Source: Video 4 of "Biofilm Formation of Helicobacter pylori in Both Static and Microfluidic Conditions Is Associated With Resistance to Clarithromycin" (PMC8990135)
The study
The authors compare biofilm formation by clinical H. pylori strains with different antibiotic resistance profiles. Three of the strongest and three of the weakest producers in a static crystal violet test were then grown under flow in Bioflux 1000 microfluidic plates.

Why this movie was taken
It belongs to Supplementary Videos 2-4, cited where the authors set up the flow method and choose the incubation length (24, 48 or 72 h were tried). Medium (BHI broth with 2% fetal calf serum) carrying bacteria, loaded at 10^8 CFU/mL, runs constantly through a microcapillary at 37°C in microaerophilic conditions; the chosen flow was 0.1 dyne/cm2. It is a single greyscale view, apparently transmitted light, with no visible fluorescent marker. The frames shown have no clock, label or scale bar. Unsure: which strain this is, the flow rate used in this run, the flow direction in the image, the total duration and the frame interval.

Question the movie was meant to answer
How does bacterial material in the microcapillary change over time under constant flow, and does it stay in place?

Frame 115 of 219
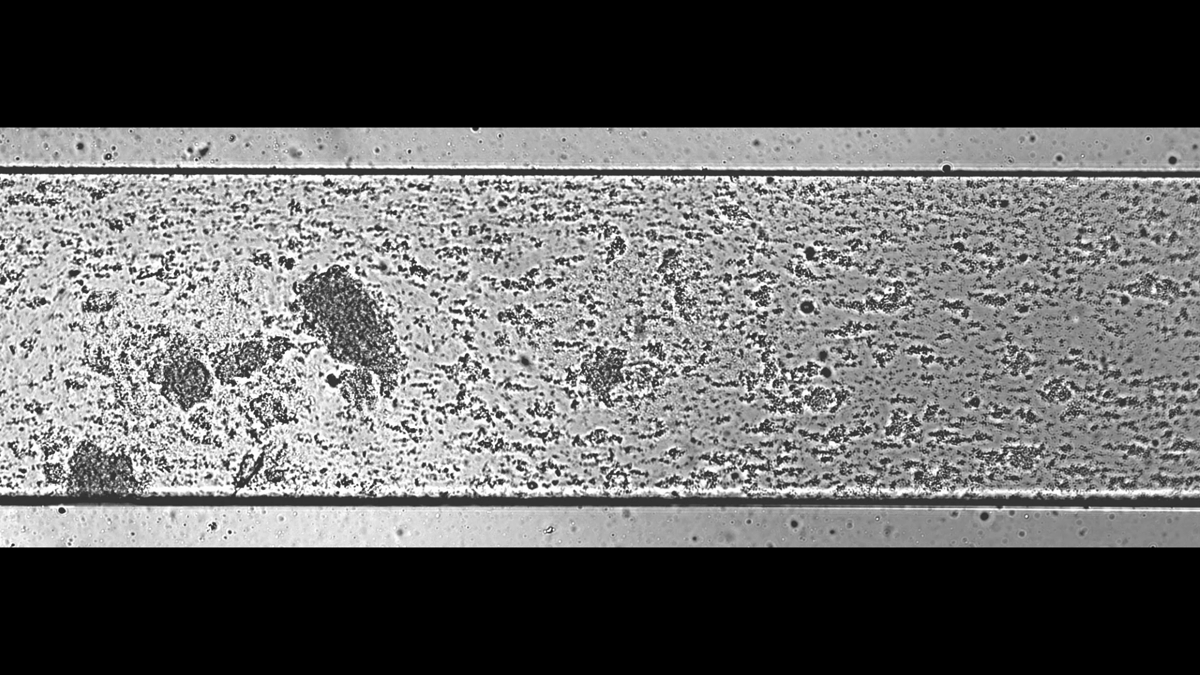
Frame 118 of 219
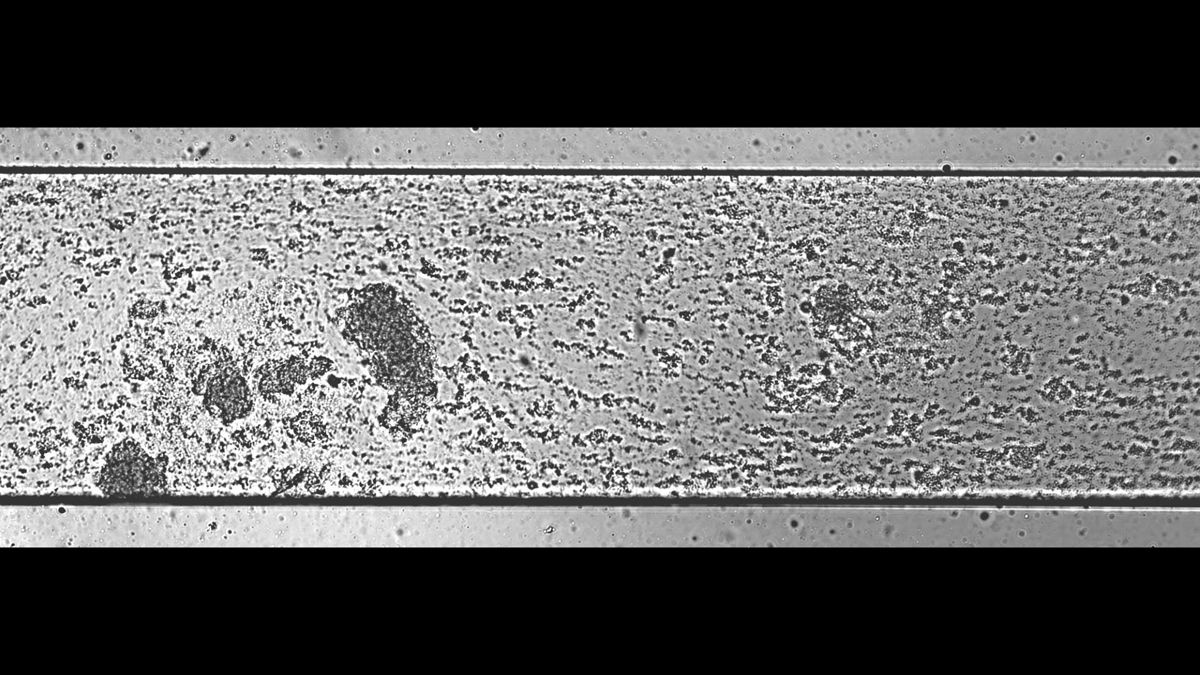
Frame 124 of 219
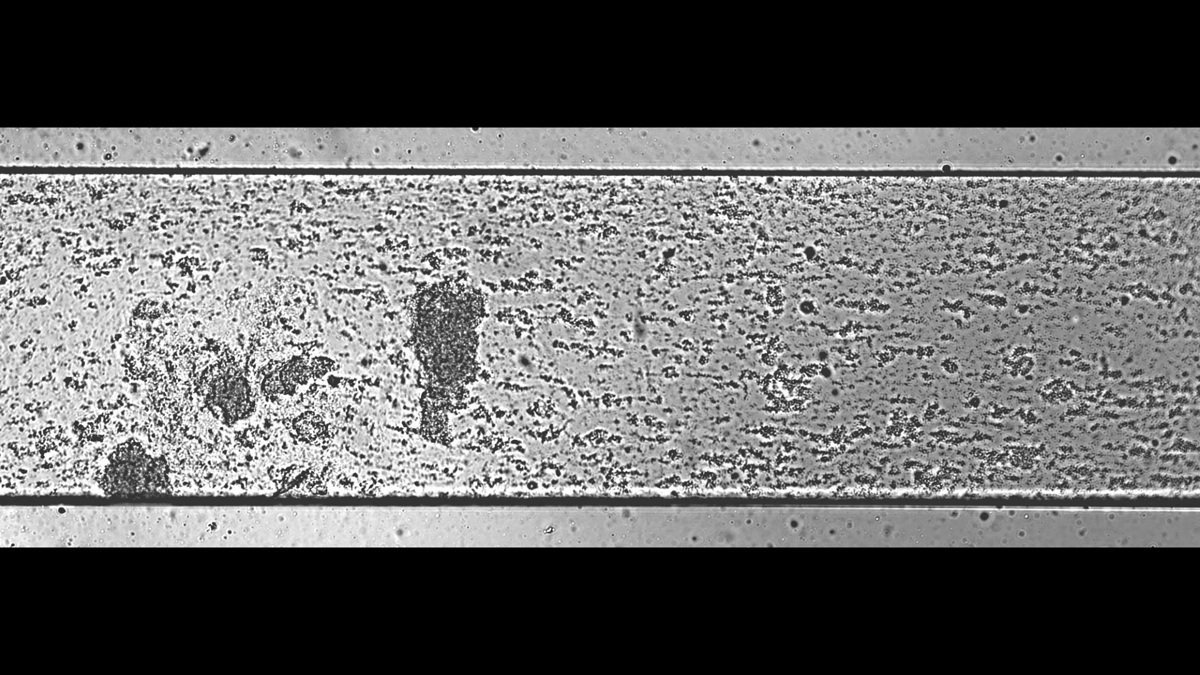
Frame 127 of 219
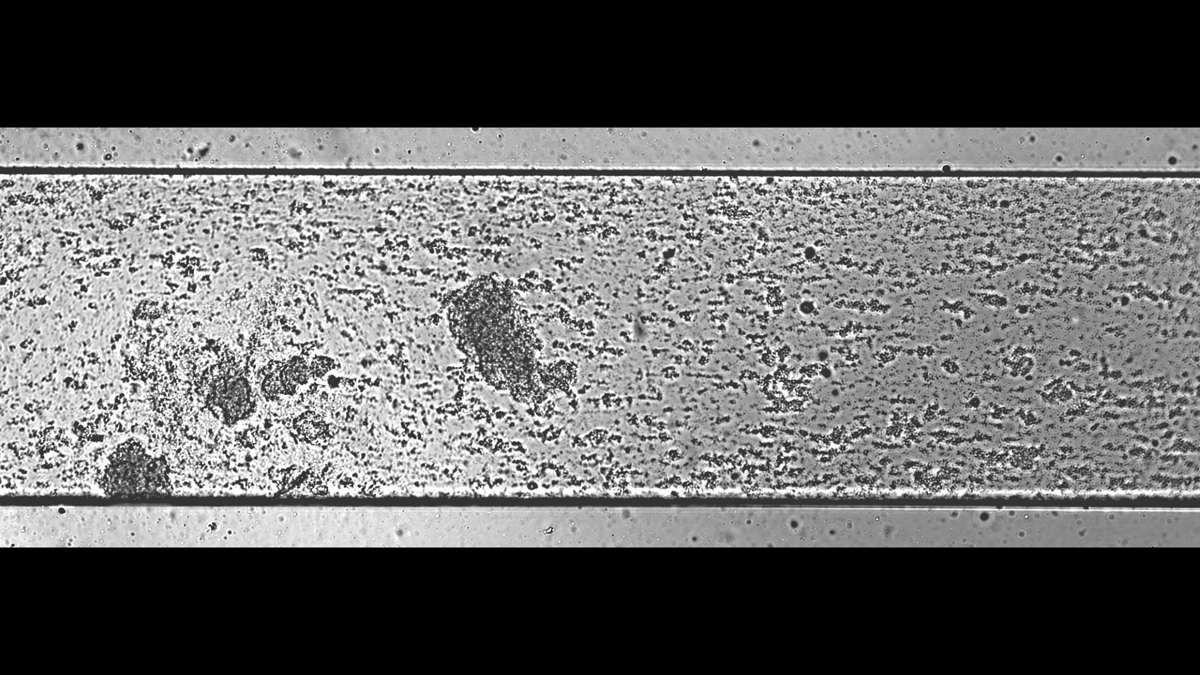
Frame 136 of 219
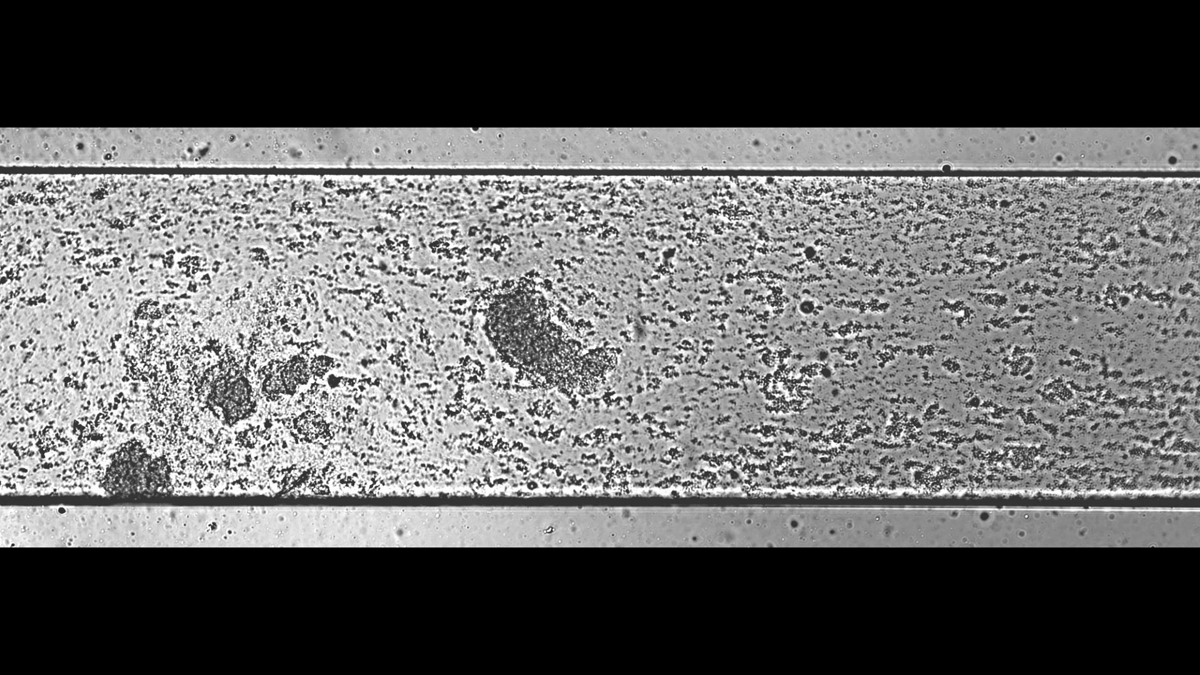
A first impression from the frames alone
A recognisable soft cluster seems to survive being crossed by the slab. The frames show a branched cluster with a stem at this site in 115-118. The slab appears to lie over or against its upper part at 124, and a cluster with a similar stem is at the same place by 134-142. The notes establish overrunning only for dark bodies that may be debris; here the survivor looks bacterial. Inference: much of the slab's underside may not be in firm contact with the floor, so it slides over attached cells on a thin fluid or matrix layer, with grip at only a few points. Material shed from the slab and left at the same place is an alternative.

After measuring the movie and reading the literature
Most attached bacterial clusters outlast a passing slab
In one Helicobacter pylori flow movie a large loose piece of biofilm passes over small attached clusters, and 9 of 13 of them keep a recognisable shape in place, against 25 of 26 on floor that was not crossed.

In this channel a carpet of small Helicobacter pylori clusters is joined by a dense slab, present from image 115. It moves downstream in irregular steps, bends into a crescent and is gone by 178 with nearly all of the carpet. The first reader noticed a branched, stemmed cluster that seemed to survive being crossed.

What cannot be tested comes first: the movie has no depth. Contact, a lubricating film and grip points are all out of reach, and the crossing rests on one slab in one movie, with one weak repeat.

The observation itself holds. Every image is stored three times, so only each third frame is independent. The slab outline covered 58% of the cluster's box at 124 and none at 136. The cluster returns within one pixel of its old place, and none of 1,394 other sites matches nearly as well. In pixels that were truly hidden, correlation with the earlier image is 0.91 before, 0.32 during and 0.59-0.70 after crossing, and 0.06 once the floor is washed clean, so dust is not the cause. The stem is visible on both sides of the event, though it was only partly covered.

The rest of the track agrees, with losses. Nine of 13 swept clusters match their former selves better than 99% of wrong positions, against 25 of 26 unswept ones. The same track before the slab scored higher (medians 0.62-0.67, against 0.49-0.51 across the passage), and after it had passed it was as steady as unswept floor. The damage therefore belongs to the crossing. It fades within 10-20 pixels of the outline, which suggests a body close to the layer, though local shear could do the same and the control profile is uneven. Later, at 166, swept tiles match poorly, partly because new loose material lies on them.

In Video 3, floor released by one moving body matched at 0.57, or 0.37 with the strictest mask, against 0.91-0.92 elsewhere. Video 2 offered no clean crossing and Video 1 has no slab.

The simplest reading is a cohesive sloughed piece that passes close over attached cells and disturbs some of them without stripping the floor. A slab riding on the opposite wall remains possible; a channel of this system is 70 um deep in another study. Deposited material is unlikely because the old pattern is what returns.

The source paper reports fragments detaching and colliding with microcolonies, but the text, figures and supplement opened give no count of what survives. Staphylococcus aureus microcolonies that break free and roll downstream are described in the same device. What is left is a small before-and-after count in another species, with the mechanism open.

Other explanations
1. Slab on the opposite wall or at mid-depth, never touching the layer (about 25%). For: no z information; a Bioflux channel is 350 x 70 um in another paper; floor beneath three bodies seen in a single image kept its pattern (NCC 0.79-0.90, ring 0.62-0.83), so projection alone proves no contact. Against: change is greater on the swept floor and falls off within 10-20 px of the outline, which suggests a body near the layer. Not decisive: local shear could do it, the 0-10 px fringe may include slab edge, and the control profile is uneven. Slab texture in the layer's focal plane does not settle it, since a thick slab is always in focus somewhere.
2. Shed slab material or regrowth at the same places (about 7%). For: 4 of 13 sites changed. Against: the old pattern returns within 1 px from the first exposed images, and the floor is steady afterwards. Regrowth from remnants between images cannot be fully excluded.
3. Slab passed beside the reader's cluster (under 5%): 58% of its box was under the outline at 124; stem and right edge only partly.
4. Dust, drift or repeated frames (under 3%): 0.06 after wash-out, drift under 0.4 px, triplicates removed.

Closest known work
Nearest opened: PMC6637047 (passages read), S. aureus in a Bioflux 1000: microcolonies detach and are carried off, small ones shed cells and roll downstream, and an exodus clears the floor. Same: loose biomass moving through this kind of channel. Left as new: H. pylori, and a before/after count of attached clusters on a crossed track, which I did not find in the passages read.
PMC8990135 (source, opened): same movies; detachment and collision, no survival count.
PMC1082509 (Rupp et al. 2005, rolling migration): title only, from that paper's reference list; could not be opened.
PMC8352988 and PMC4538384: abstract openings only; a migration model and floc streamers, neither on crossed attached cells.

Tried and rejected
First dust mask removed 56% of the channel and left one swept patch; a 28% mask was used instead. Overlapping patches (n=135) overstated the sample and were replaced by non-overlapping tiles; object pixel overlap had a high chance level and was replaced by a matched-null test, lowering survival from 10 to 9 of 13. Automatic outlining in Video 3 failed; hand polygons used. Under-slab pattern correlation (0.00-0.22, no matched null) and band power could not place the slab in depth. Bodies seen in a single image were not counted as crossings, as they may have been in mid-stream.

